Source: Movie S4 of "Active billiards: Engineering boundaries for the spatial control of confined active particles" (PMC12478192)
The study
The authors model how swimming particles spread inside a container, given its shape and how the particles turn at its edge. They test the model with the single-celled flagellated alga Euglena gracilis (about 50 µm long, 10 µm wide), which responds to light-dark borders. The "walls" are only the edges of a projected light pattern.

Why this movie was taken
It shows cells in a pattern of six overlapping ellipses joined in a row, with the end of one ellipse meeting the side of another. Experiments began with cells spread about evenly, when the pattern was switched on. Cells are in a 100 µm thick chamber, imaged under red light at 1x magnification. Single panel: bright-field images, background subtracted and inverted, so cells are bright on black; blue is the fluorescence image of the projected 470 nm light pattern, and black around it is unlit. Shown at 8x speed. No clock or scale bar is visible in the two frames seen. The pattern was used in two mirrored orientations.

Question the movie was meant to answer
How do the cells move within and between the ellipses, and how are they distributed over time?

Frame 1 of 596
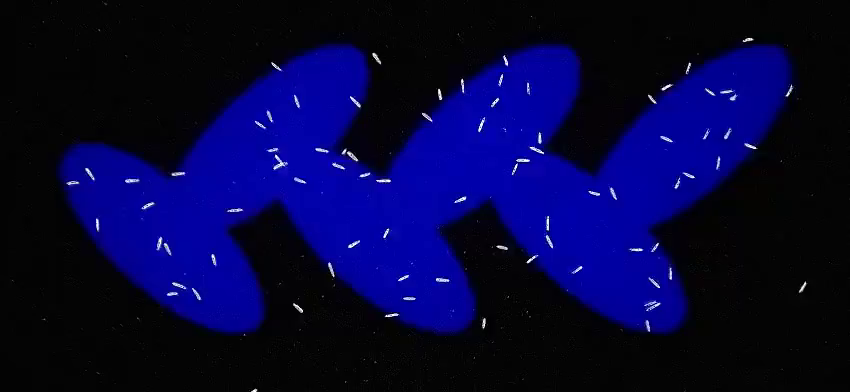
Each bright spindle is one *Euglena gracilis* cell, a swimmer pulled by a single emergent flagellum that normally rolls about its long axis as it goes (PMC11588070). From other work, a photoreceptor at the flagellar base and the shading eyespot let the cell sense light as it rolls, and a sudden change in intensity switches the flagellar beat from forward swimming to sideways turning. Step-up responses depend on photoactivated adenylyl cyclase. A weak step-down response persists after that enzyme is knocked down (PMC13024336), so another, less well understood sensor may contribute. Here nothing solid bounds the ellipses, so any confinement must come from cells turning at the light-dark border. Numbered toward the last ellipse, each ellipse receives in its side the end of the one after it, so forward and backward passage use differently shaped exits. The experiment asks whether border turning plus this asymmetry biases passage and accumulation.

The cells are extended, as expected for swimmers, and point in many directions. All six ellipses hold similar numbers, with about 22 cells in the first pair and 29 in the last. About 75 cells lie in the light or across its edge and only a handful farther out, so the lit area is already roughly thirty times denser than the open dark. Since the experiment began with cells spread evenly, light retention was probably well under way by this frame. One frame cannot show swimming direction, turning or passage between ellipses.

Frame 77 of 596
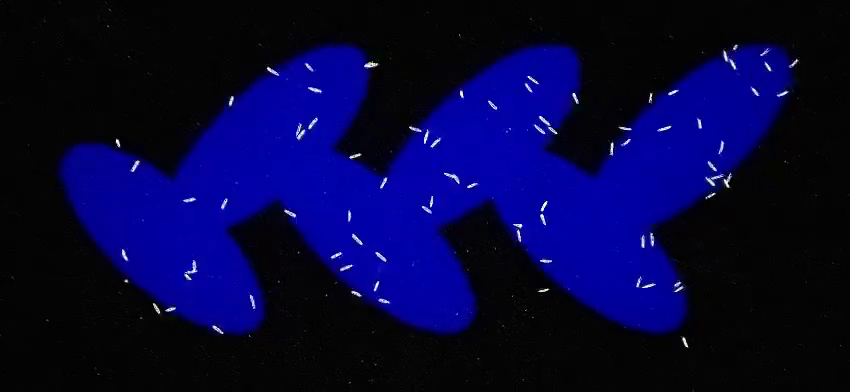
The cells keep swimming and redistribute among the ellipses, while the light border continues to hold most of the population. They advance about three-quarters of a body length per frame, enough to cross an ellipse's width in about ten frames, so each ellipse is re-sorted several times here. Occupancy rises and falls by ellipse: the second thins out and then refills, as does the free end of the fifth, while the first fills and then loses cells. Traceable cells pass through the lit openings both ways, but somewhat more often toward the last ellipse (about 65 passages forward, 50 back).

Cells repeatedly cross the border, yet none build up outside it. Those that return typically reach only a quarter of a body length into the dark, and nine in ten turn back within about half a length. This fits a step-down response: the cell senses the light drop after crossing, then changes its flagellar beat and turns while still moving forward, making the "wall" leaky and slightly delayed.

The last ellipse now holds about 21 cells against 15 at the start, many near its rim and free end. That could be an early directional bias, but swings elsewhere are similar in size, so it remains tentative.

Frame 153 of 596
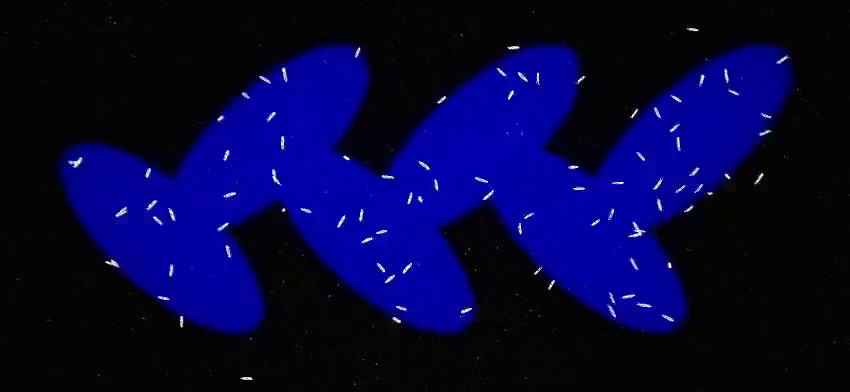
The last two ellipses gain cells together and exchange them through their shared opening. Their combined number, in the low 30s until about the middle of this interval, rises to nearly 40, against about 25 in the first two. Traced passages between fifth and last are even (about 17 each way), while the fourth passes slightly more forward into the fifth than it receives back. The crowd at the last ellipse's free end disperses, cells gather in the fifth and around the junction, and then the last ellipse refills. That free-end crowd was therefore transient, while the excess across the pair persists and modestly strengthens the case for a bias.

The geometry offers a possible cause. Each ellipse's side receives the end of the one after it, so a cell turning repeatedly between the long sides would meet the forward opening often but the backward one, at the end, less often. That is a guess, and an uneven start or uneven arrival from the dark is not excluded.

A few cells swim several body lengths into the dark, so border turning sometimes fails, yet no dark population builds up.

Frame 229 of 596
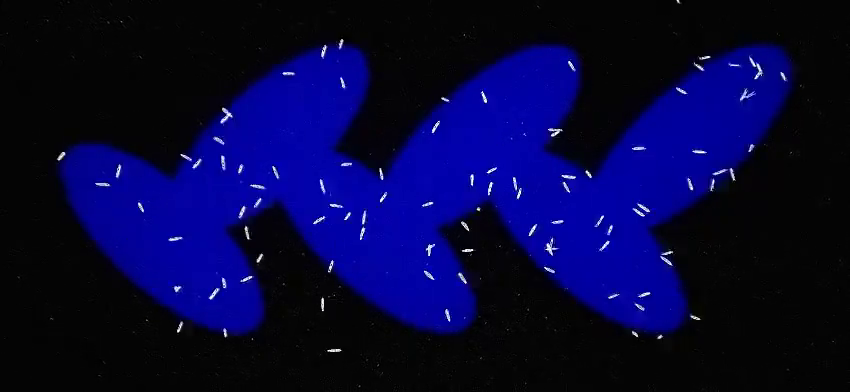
The cells trade places along the chain in almost balanced numbers, so the last pair keeps its excess without adding to it in this interval. The last ellipse holds 20 to 25 cells for most of the time and then thins to about 18, while the fifth gains and others cluster around the opening between the fourth and fifth. Traced passages fit this: more cells leave the last ellipse for the fifth than enter it, and the other openings pass nearly equal numbers each way. Any geometric bias is therefore weak enough to be hidden by ordinary exchange over a few dozen frames. The last pair still holds nearly 40 cells against about 25 in the first two, essentially the same gap as before, so the earlier case for a bias is neither strengthened nor weakened.

The third ellipse thins to about eight cells and then refills to about 14, while the second stays well filled near their shared opening. Cells cross that opening both ways, so the refilling need not be a one-way pulse.

Several cells now swim in the dark notches between neighbouring ellipses. With step-down turning delayed, a cell can leave one ellipse and strike the next before turning back. A few paths do join two ellipses through the dark, about as many backward as forward, against more than 150 passages through the light.

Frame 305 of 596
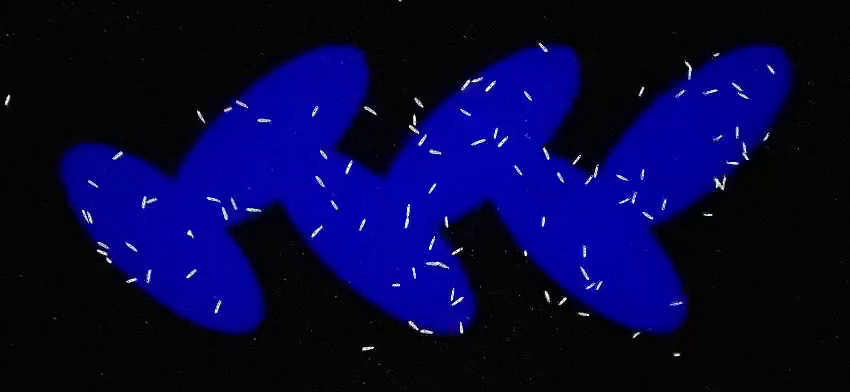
The cells keep passing between ellipses both ways, and the far-end excess fluctuates without building in this interval. A crowd gathers in the fifth ellipse around its opening to the last. The last ellipse then fills, first near that opening and later at its free end, while the middle of the fifth empties. This is a clear sequence consistent with forward passage, but it does not last: cells later spread back along the last ellipse's flank and to the opening. Traced passages between these two ellipses are nearly equal (about 21 in, 19 out), and the last pair holds 33 to 40 cells, ending near 34.

Farther back, the second ellipse thins to seven or eight cells and stays sparse, while the third rises to about 20 with a transient crowd at its free end. The first pair stays near 23. A few cells in the dark notch beside the second ellipse's opening are followed by others at the third ellipse's edge. Traced paths that join two ellipses through the dark are few here and mostly run backward, so delayed turning offers an occasional second route rather than a forward shortcut. Far strays remain rare, so border turning still confines most cells.

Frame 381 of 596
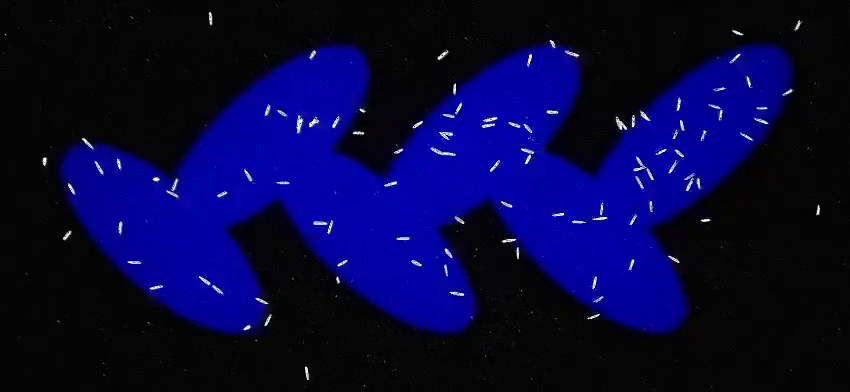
The cells now shift forward along the second half of the chain, and this time they leave the last ellipse the fullest so far in these notes. The fifth ellipse first fills out to its free end, drawing cells from both neighbours. That crowd then empties toward the opening to the last ellipse and thins to about ten, as the last rises from roughly 20 to a peak near 34 before easing to 28. A cell turned back at the fifth's closed end is sent along its length, past the side opening, so geometry could drive this burst. Traced passages favour the forward direction at all three far openings: about 22 to 12 from third to fourth, 23 to 15 from fourth to fifth, and 25 to 17 into the last. The pair reaches about 46 and ends near 41, up from 34, so this is a net gain and not only exchange within the pair.

Farther back, the third ellipse thins to eight or nine as the fourth refills to about 21, as forward passage would give, while the first pair stays in the mid-20s. A few cells sit just outside the last ellipse's flank, as expected if step-down turning lags the crossing.

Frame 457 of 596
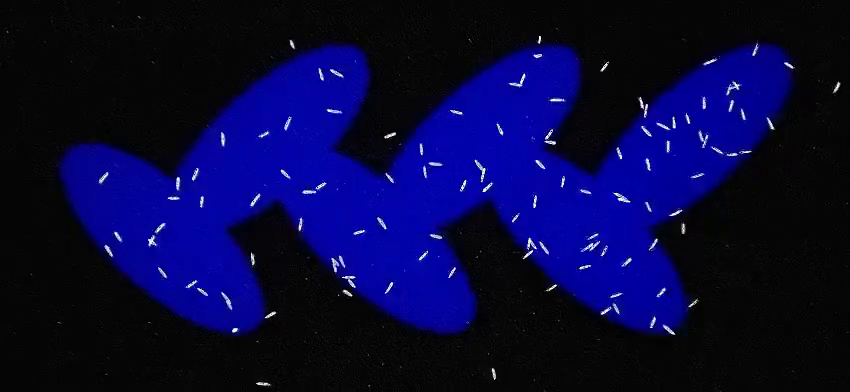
The last ellipse reaches its fullest state so far, then returns cells to the fifth, so the excess at the far end is maintained by exchange in both directions rather than by one-way trapping. The fourth ellipse first thins to about 11 cells as the last rises to nearly 40, consistent with forward passage through the sparse fifth. The crowd then spreads toward the shared opening, the last ellipse falls to just under 30, and the fifth refills to about 24, including its closed end. Traced passages between these two are the busiest yet and slightly favour return (about 29 in, 32 out), while the fourth sends more cells into the fifth than it gets back (about 23 to 15). So the pair gains from behind even as it mixes: it now holds about 50, up from about 41, and the bias has grown.

Farther back, a group in the second ellipse is followed by a crowd just inside the third, which spreads along it before the fourth partly refills. This fits a forward pulse, probably guided by repeated turning, though cells also move back from the fourth into the third. Several cells overshoot into the dark corner beside the last opening, where delayed step-down turning could return them to either ellipse.

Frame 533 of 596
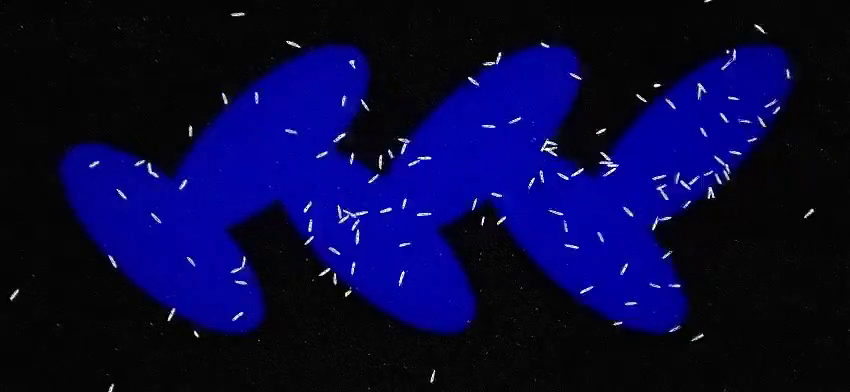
The cells make a wave-like forward shift along the chain, and the last pair gains again. The third ellipse first thins to about ten cells. Cells gathered in the first ellipse then thin as a crowd appears in the second, shifts toward its opening into the third, and is followed by the third filling to about 20. This is a clear multi-ellipse sequence consistent with forward passage, and traced cells support it: every opening passes more cells forward than back, for example about 16 to 10 from the second to the third. Some of the third's cells still came back from the fourth.

At the far end, the fifth swells to about 30, including its closed end, then thins to about 20 as the last ellipse refills to about 35, many along one flank and near the opening. The pair now holds about 55 against about 20 in the first pair. It has risen stepwise from about 30 at the start, while the first pair has barely changed, so the bias has grown over the movie.

Several cells sit in the dark notches beside the third and fifth ellipses. Delayed step-down turning would probably carry them there, but traced paths joining two ellipses through the dark remain rare in this interval.

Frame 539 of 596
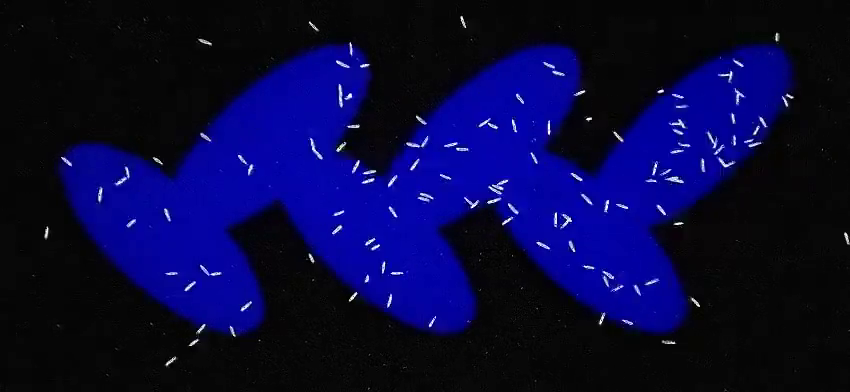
The cells show how a crowd disperses: the group near the third ellipse's flank spreads toward the fourth. The third falls slightly, from about 20 to 17, while the fourth rises from about 16 to 20. Cells cross their shared opening both ways, so the net forward step is small. Some cells in the dark notch beside the opening turn back in at the corner at the same time. They had strayed only a fraction of a body length, so this is ordinary border return rather than a shortcut, and others likewise re-enter the fifth.

In the last ellipse, the flank crowd leaves the border and crosses inward as a loose front, so the light edge redirects cells without holding them. Its count stays near 35.

One cell just outside the last opening's corner swings its axis while barely advancing, as expected if a light drop changes the flagellar beat to produce turning. Beyond the last ellipse, another cell moves outward for about three body lengths, more slowly than most. In other work step-down responses adapt within about 20 seconds (PMC9986316), so a cell that misses its turn may simply keep going.

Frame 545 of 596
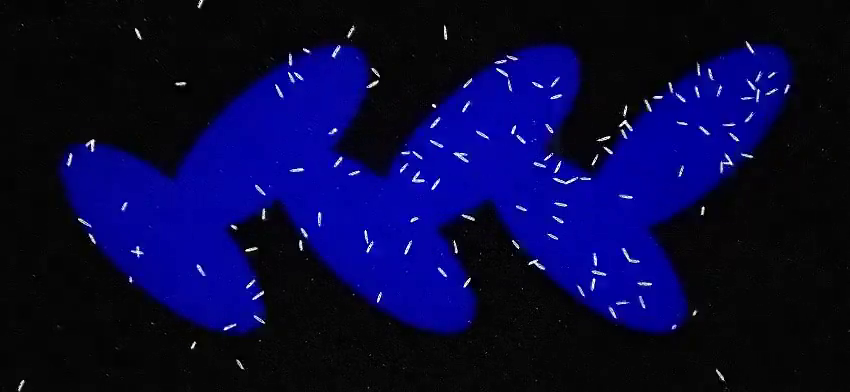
The cells now show the delay in border turning as a group: the loose front that crossed the last ellipse reaches the opposite flank and overshoots it. About seven cells end up strung along the dark notch, mostly within a body length or so of the edge, while the middle of the ellipse near its opening nearly empties. A few cells travel almost abreast from the interior toward the notch corner, and cells begin to gather at the fifth ellipse's edge there. The notch could therefore return cells backward as well as forward. One cell outside the last opening's lower corner keeps changing its axis while gaining little ground, consistent with flagellar steering after a light drop.

The last ellipse falls from the low 30s to about 30, but the fifth hardly changes, so the loss is mostly overshoot so far. The fourth rises from 20 to about 25. It is fed from both sides: a few cells come forward from the third, and about six come back from the fifth against three that go the other way. The rise is therefore not simply a continuing forward pulse. In the second, cells at the free end cross to the other flank.

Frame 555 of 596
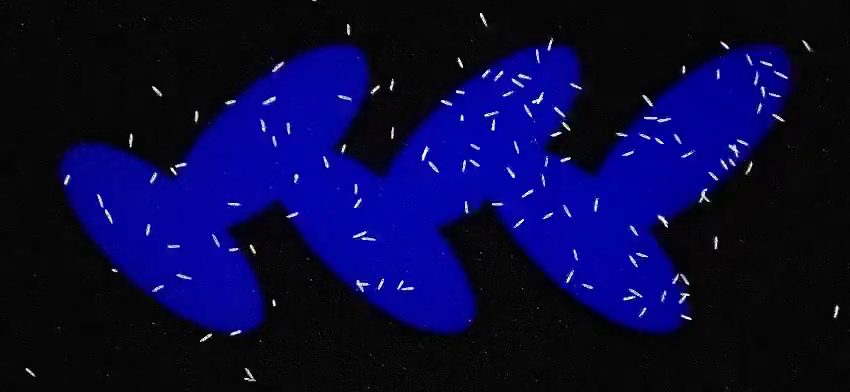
The cells that overshot the last ellipse now complete the turn, showing border steering on both sides of one swing. Most of those along the dark notch re-enter, and a loose group then crosses to the opposite flank, where about ten gather and a few overshoot again. The ellipse holds close to 30, so delayed turning returned most of the group. At the notch corner, about half a dozen cells move into the fifth. Three are traced out of the last ellipse, one of them after a short loop through the dark corner; others are probably the fifth's own cells turning back at that edge.

The fourth ellipse mainly reshuffles: it stays near 25 and the third near 13, while the fourth's cells sweep from one flank toward the other and its free end. Traced cells cross between fourth and fifth only backward here, so the earlier forward shift has paused.

Outside the last opening's corner, a cell swings through a broad turn, heads briefly toward the light, then curves away. Its steering seems to outlast the light drop and overshoot, so turning does not always aim a cell homeward.

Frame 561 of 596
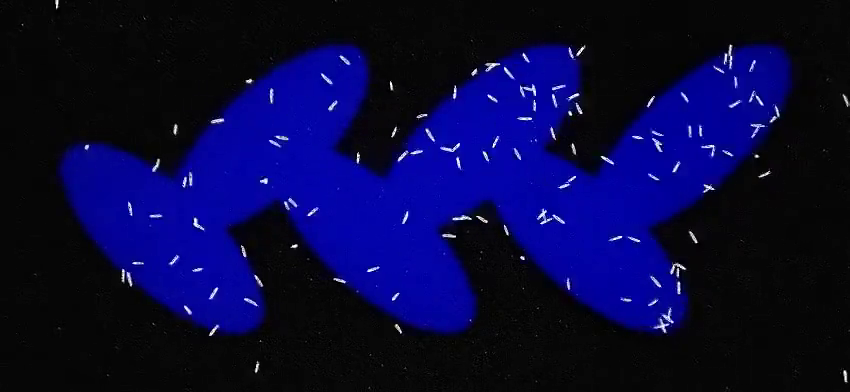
The cells in the last ellipse complete another border turn: those gathered along the flank swing inward, and a smaller group that meets the free end also turns back. By now both mix in the interior. The ellipse stays in the upper 20s, so the light drop mainly reorients cells and the earlier side-to-side synchrony is fading.

At the corner of the opening, one cell first turns with little advance, then swims about a body length per frame into the fifth ellipse. This is the best-traced backward passage so far. The fifth stays near 20, many cells at its closed end.

The third thins to under ten while the fourth holds about 30. Several cells now string along the dark notch between the third and fifth, probably overshooting from the fourth.

Beside the last opening, a cell keeps swinging its axis in the dark, drifting about two body lengths. The turning response therefore need not fade quickly in constant dark, as suggested earlier.

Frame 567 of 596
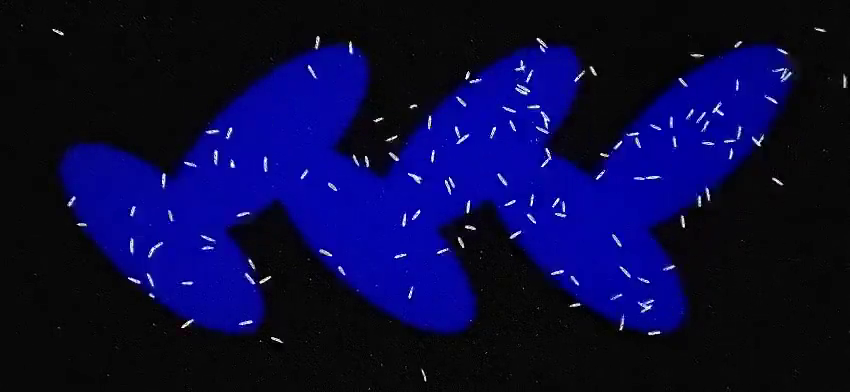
The cells turned back at the last ellipse's free end now travel along its length toward the opening, at first as a loose rank of nearly parallel swimmers that later scatters. One cell shows the border turn closely. At the lower flank it barely advances, shrinks briefly to a compact spot, then extends and swims inward. It probably tips end-on, since the chamber is deeper than a cell is long, so steering may be three-dimensional. Others cross that flank and overshoot.

One cell swims from the fifth ellipse through the opening into the last on a nearly straight path, almost a body length per frame. This well-traced forward passage complements the earlier backward one. Another shows the notch route: after overshooting the fourth's flank, it crosses the dark notch and now enters the fifth, so delayed turning can carry a cell between ellipses. The last ellipse holds about 30 and the fifth just over 20, little changed.

The fifth's closed-end crowd spreads inward. The fourth keeps about 30, while several cells collect in the dark notch between it and the second, probably overshooting its flank. Just outside the last opening's corner, a cell continues reorienting with little net progress.

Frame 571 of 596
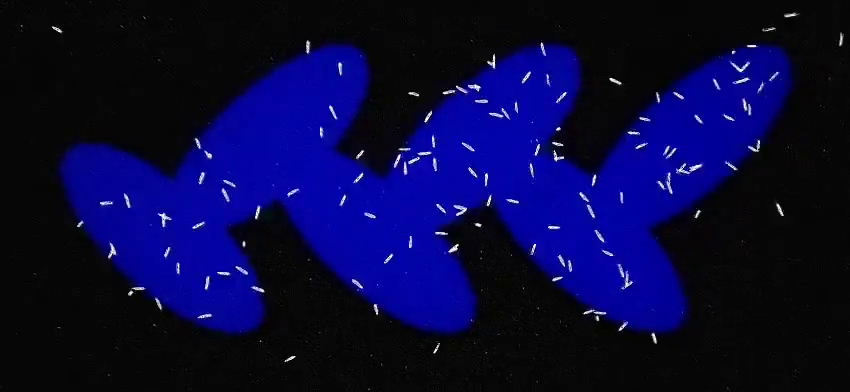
The cells that strayed into the dark notch beside the fourth ellipse now steer back. Most re-enter along its flank and make a loose cluster just inside, so the notch works mainly as a turning zone here. The earlier shortcut into a neighbour gains little support in this interval. A second group, previously near the fourth's free end, sweeps across to the same flank, where its leading cells reach the border. The fourth stays near 30.

At the corner between the fourth and fifth, several cells overshoot and stall. Two swing their axes with little advance and look foreshortened, consistent with flagellar turning that tips them out of plane.

The fifth's closed-end crowd thins into a file, and at least one member swims lengthwise past the side opening toward the fourth. The path away from the closed end can therefore also feed backward return. In the last ellipse, a group drifts toward its opening without an obvious change in total.

Beyond it, two cells cross the dark on steady paths.

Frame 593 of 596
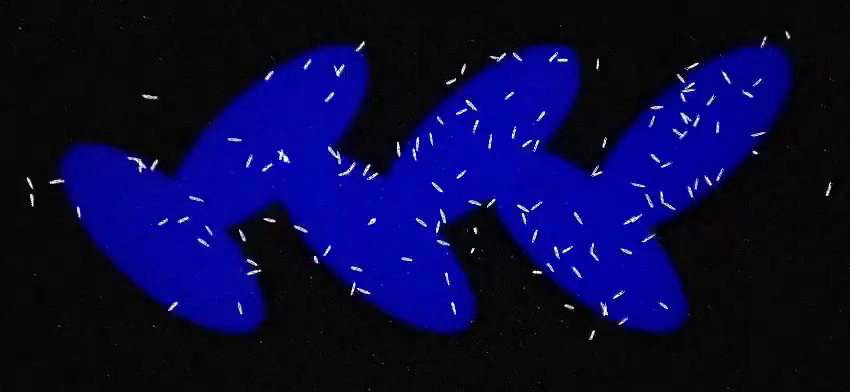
The cells send crowds through the middle of the chain in both directions. Those in the fourth ellipse sweep toward the flank opposite the one where they had gathered and toward its open base. A band of swimmers then extends through that opening into the third, which rises from about 11 to 18. Only part of that rise is backward flow: about as many cells come forward from the second ellipse, none of them traced going back. Two of these forward paths run through the dark notch beside the second's opening. The fourth climbs to just over 30, then drops to the low 20s in a few frames, losing cells both back to the third and forward into the fifth.

The fifth's upper half nearly empties as its cells move away, then a loose file runs down it from the fourth's side. The openings therefore pass cells both ways, as local crowds turn and disperse.

In the last ellipse, flank cells again cross to the opposite side, and it holds about 30. Beside the fifth's closed end, a small clump overshoots, then partly re-enters, as delayed step-down turning predicts.

The last pair still holds about 52 cells against 26 in the first pair, an excess much larger than at the start, though a geometric cause remains unproven.

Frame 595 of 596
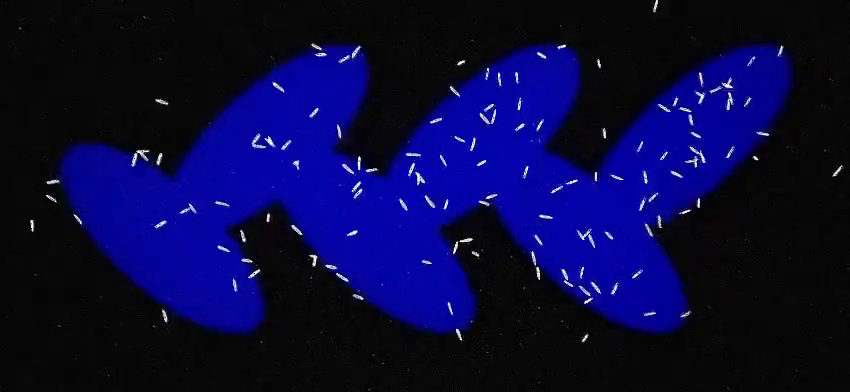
The cells are mostly turning at their borders over this short interval, and the totals stay nearly unchanged. Beside the opening between the third and fourth ellipses, one cell lying along the fourth's edge swings its axis through roughly a right angle with little advance, then swims inward. That order is what a change in flagellar beat after a light drop should produce: reorientation first, escape from the edge second. On the third's adjoining edge, a nearly parallel pair also draws inward while neighbours still pivot. Two overshooters return at the last ellipse's free end.

Passage remains two-way in tendency. Near the lower corner of that opening, one cell appears to enter the fourth from the third, while several fourth-ellipse cells head toward the third without yet crossing. Another slips into the dark notch.

The last pair still holds just over 50 cells and the first pair about 24. Since the start the last pair has gained more than 20 cells and the first pair only a few. Turning thus retains a population that keeps mixing, with a far-end excess that grew over the movie, whose geometric cause one movie cannot establish.

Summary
*Euglena* swim by flagellar beating and turn mostly after crossing from light into dark, so a light drop acts as a leaky, slightly delayed wall. Cells that return typically go only a quarter of a body length into the dark, and nine in ten turn back within about two-thirds of a length. At frame 1 all six ellipses were occupied and few cells lay in the dark, so light retention had already begun. Cells advance about three-quarters of a body length per frame and passed openings both ways throughout. Net forward shifts were clearest at frames 305–381 and 457–533, and return from the last ellipse to the fifth by 457. Closely spaced frames (539–571) showed cells overshooting, pivoting and returning.

The population in or touching the light rose from about 75 to just under 120. The last pair of ellipses rose from about 29 to just over 50, in steps, and the fourth gained late. The first pair stayed in the 20s. (No clock is shown, so times are frame numbers.)

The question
The movie answers it in good part. Within ellipses, cells cross the interior, overshoot the edge and turn back. Between ellipses, passage is two-way with a small forward excess: about 650 traced passages toward the last ellipse against 580 back, net forward at every opening. The last pair's share of lit cells rose from about 39% to a peak near 48%, then 44–45%, while the first pair's fell from about 27% to 22%. Uneven entry from the dark does not readily explain this: among traced cells, net entry was larger into the first pair (about 22) than the last (about 8). The far-end gain therefore came mainly through the openings, as a modest geometric bias would give. One run cannot separate this fully from chance or from the starting distribution; the mirrored pattern and repeats are needed.

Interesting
1. *Light-zone recruitment.* The lit population grew by about half. Traced cells came in from the open dark roughly twice as often as they escaped to it (about 120 against 60), so the pattern acts as a one-sided trap. The study's checkerboard movie shows the same collection from an even start. I am fairly sure of this; a wider view and varied intensity would test it.

2. *Steering that lasts in the dark.* Some cells near the last opening kept swinging their axis (539–567), while others swam away (539, 571). In other work, step-down responses adapt within about 20 seconds (PMC9986316) and the turning beat can also start spontaneously in the dark (PMC11588070). Cells may therefore differ in adaptation or in spontaneous beat switching. Pivoting is clear; the cause is a guess. Apply uniform light drops to tracked cells and film the flagellum; three-dimensional imaging would separate tipping from cell-body contraction.

3. *Notch crossings.* A few cells left one ellipse, crossed a dark notch and entered another (fourth to fifth, 556–565; second to third, 577–585). Paths going more than about half a body length into the dark made up under 4% of traced passages, with no clear direction, so they add leakage rather than the forward bias.

4. *Loose group sweeps.* Last-ellipse cells crossed from flank to flank together (535–557), then mixed. Over the whole movie, the group's average position across each ellipse varied no more than independent swimmers would give. These sweeps therefore need no interaction between neighbours, though a weak one is not excluded. A higher cell density would test for it.

